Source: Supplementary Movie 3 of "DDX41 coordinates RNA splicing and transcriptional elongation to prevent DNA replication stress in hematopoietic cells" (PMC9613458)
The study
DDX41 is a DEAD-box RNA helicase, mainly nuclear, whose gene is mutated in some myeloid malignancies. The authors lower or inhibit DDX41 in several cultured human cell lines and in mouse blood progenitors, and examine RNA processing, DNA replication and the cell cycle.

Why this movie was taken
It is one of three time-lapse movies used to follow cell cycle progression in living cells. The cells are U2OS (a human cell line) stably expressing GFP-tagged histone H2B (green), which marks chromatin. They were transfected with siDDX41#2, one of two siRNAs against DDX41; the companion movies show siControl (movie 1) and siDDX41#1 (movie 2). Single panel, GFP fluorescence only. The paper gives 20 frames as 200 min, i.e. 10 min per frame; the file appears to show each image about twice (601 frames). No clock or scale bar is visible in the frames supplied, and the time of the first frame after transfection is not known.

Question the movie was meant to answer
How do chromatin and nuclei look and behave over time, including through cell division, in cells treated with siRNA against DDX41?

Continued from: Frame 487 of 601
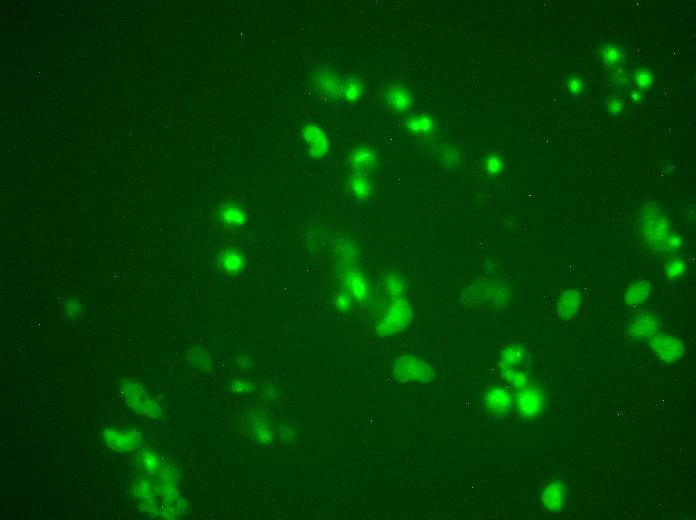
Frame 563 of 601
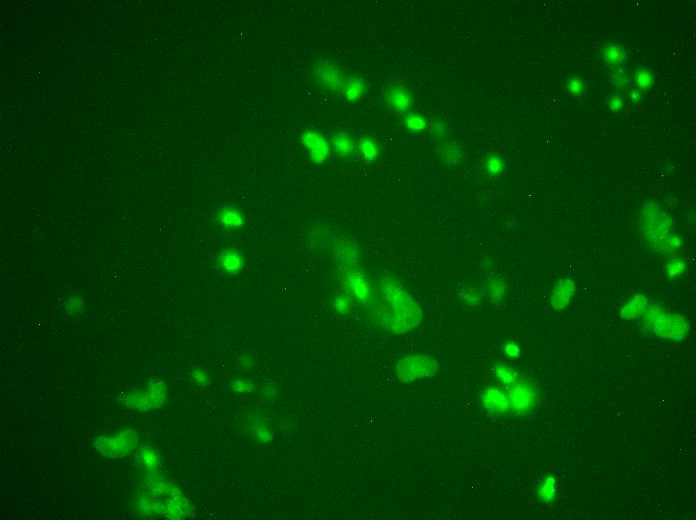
Chromatin now collapses more often than it divides over this roughly 6 h, and death looks like an increasingly common fate of the abnormal nuclei. In the lower-right colony, the arc of lobes left by the failed-looking division holds for nearly 4 h. Its lower part then compacts, and the upper part follows about 2 h later, leaving two small, dense bodies. That delayed, stepwise collapse fits apoptosis after severe missegregation, though renewed condensation in two abnormal daughters remains possible. The oval nucleus that had crawled out below this colony also shrinks abruptly near the end into a small, two-lobed body.

In the lower-left region, a dim nucleus shrinks within about 65 min and stays small for 5 h, favouring pyknosis. The facing pair left of the central colony also remains compact, now beyond 10 h. In the upper group, the touching lobes become one compact body beside a faint one, so my slow-segregation reading weakens.

Between the central and lower-right colonies, the dimmer of two overlapping nuclei contracts within about 20 min into a small, bright crescent beside its neighbour, so this is shrinkage rather than division. At the right edge, by contrast, a body condensed since the early hours has spread into a large, dim, lobed mass, as slippage or late lysis might leave. Several smooth nuclei, including the lone one, move and bend without condensing, so the response remains uneven.

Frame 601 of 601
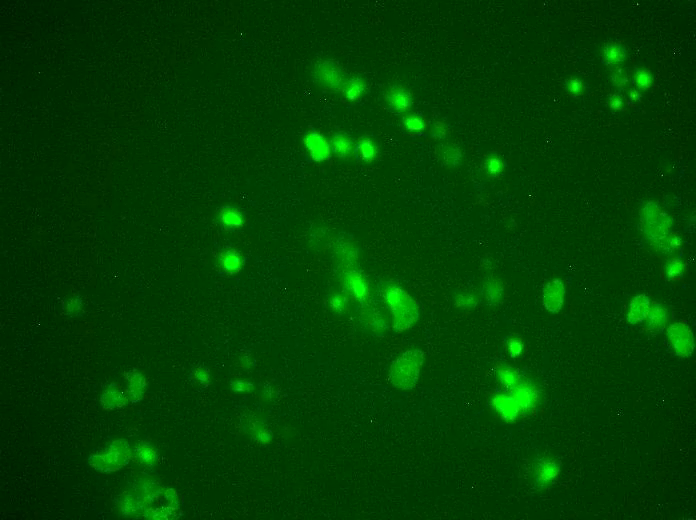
No cell visibly divides over this last roughly 190 min, and the population ends split between apparently living interphase nuclei and chromatin that stays compact. The facing pair left of the central colony has now been dense for more than 13 h, and the upper-right fragments and most small upper-group bodies barely change, which favours death over prolonged mitosis. The bright body near the bottom edge loses its two-lobed outline within about 35 min and becomes hazy, probably because a dying or rounded cell lifts off, though late lysis is possible.

Smooth nuclei still turn and migrate: the lone nucleus rotates and broadens, and one right-edge nucleus crawls away from its neighbours. In the lower-left group, a lobed nucleus opens into two lobes around a gap and the ring-like one keeps its holes, without condensing, so deformed nuclei can persist in living cells. Replication damage carried through faulty mitoses could explain this mixture, but only siControl and siDDX41#1 can tie it to DDX41 loss rather than transfection, imaging stress or U2OS instability.

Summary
H2B-GFP sits in nucleosomes, so the movie reports chromatin passing between decondensed interphase, condensed mitosis and, in dying cells, irreversible compaction. It spans about 50 h, taking each image as shown twice. At 0 h most cells had smooth or mildly notched interphase nuclei. Clean two-way divisions finished at about 4.7 h, 8.2 h and 23.7 h; one daughter of the first stayed notched, and the last divided only after more than 2 h condensed. From about 3 h a right-edge cell condensed and stayed so for more than 17 h without splitting. At about 15 h a cell in the upper-right trio pulled its chromatin apart in what looks like a three-way anaphase, while rings there and in the lower-left group opened into arcs of lobes without dividing. Later, many nuclei collapsed within a single 10 min step and stayed dense. One apparent segregation near 37 h opened into an arc of lobes, which collapsed after about 7 h. By 50 h dense bodies lay beside large or lobed, apparently interphase nuclei, and the field held no more chromatin bodies than at the start (roughly 45-50, some of them fragments).

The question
SiDDX41#2-treated cells can divide (frames 57, 99 and 285), but clean divisions are rare, and prolonged condensation, multipolar or failed-looking segregation, misshapen nuclei and lasting compaction become common. The companion movies give this meaning. In siControl, at least ten cells form bright plates that split cleanly, in well-seen cases after about 30 min, nuclei stay mostly smooth, and the main colony grows from about 22 to 34 nuclei by the same automatic count; a few control cells also stay compact and probably die. In siDDX41#1 the count does not rise (about 77 to 63) and bilobed and compact nuclei are frequent, though many were notched from the start. Agreement between two siRNAs supports an effect of DDX41 loss over transfection or imaging stress. It rests on one field each, with different starting densities and no rescue. DDX41 knockdown raises damage and replication stress markers in U2OS (PMC8677849), and replication stress can split spindle poles early in other cells (PMC6687892), a plausible route to multipolar division. This movie reports neither damage nor poles, and overlapping or out-of-focus cells leave many single events ambiguous.

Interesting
First, the isolated pair left of the central colony, probably sisters, never divides, and both nuclei condense and shift in the same 10 min step at about 36 h, then stay compact for nearly 14 h. Relatives may share inherited damage or protein levels, or one detaching cell may have pulled the other. Confidence is high for the timing and low for the cause; lineage tracking against unrelated neighbours, with a caspase and a p21 reporter, would test it.

Second, the lone nucleus below the central colony never visibly condenses, yet from the early hours its area grows almost twofold and its total H2B-GFP by about 1.6 to 1.8 times, while a stationary reference cell does not brighten. Flattening alone should not raise the total, so growth of chromatin through S phase into a G2 arrest, or re-replication, is likelier, though GFP can accumulate without DNA synthesis. Confidence is moderate; FUCCI, DNA content and EdU would separate these.

Third, some lower-left nuclei keep lobes and holes for many hours while changing shape, apparently in living cells, and at least two emerge from rounded or ring-like states. Mitotic slippage or missegregation could leave envelopes reformed around scattered chromosomes; a weak lamina is an alternative. Confidence is moderate in the persistence, limited by overlap; confocal imaging with lamin and NLS reporters would distinguish them.

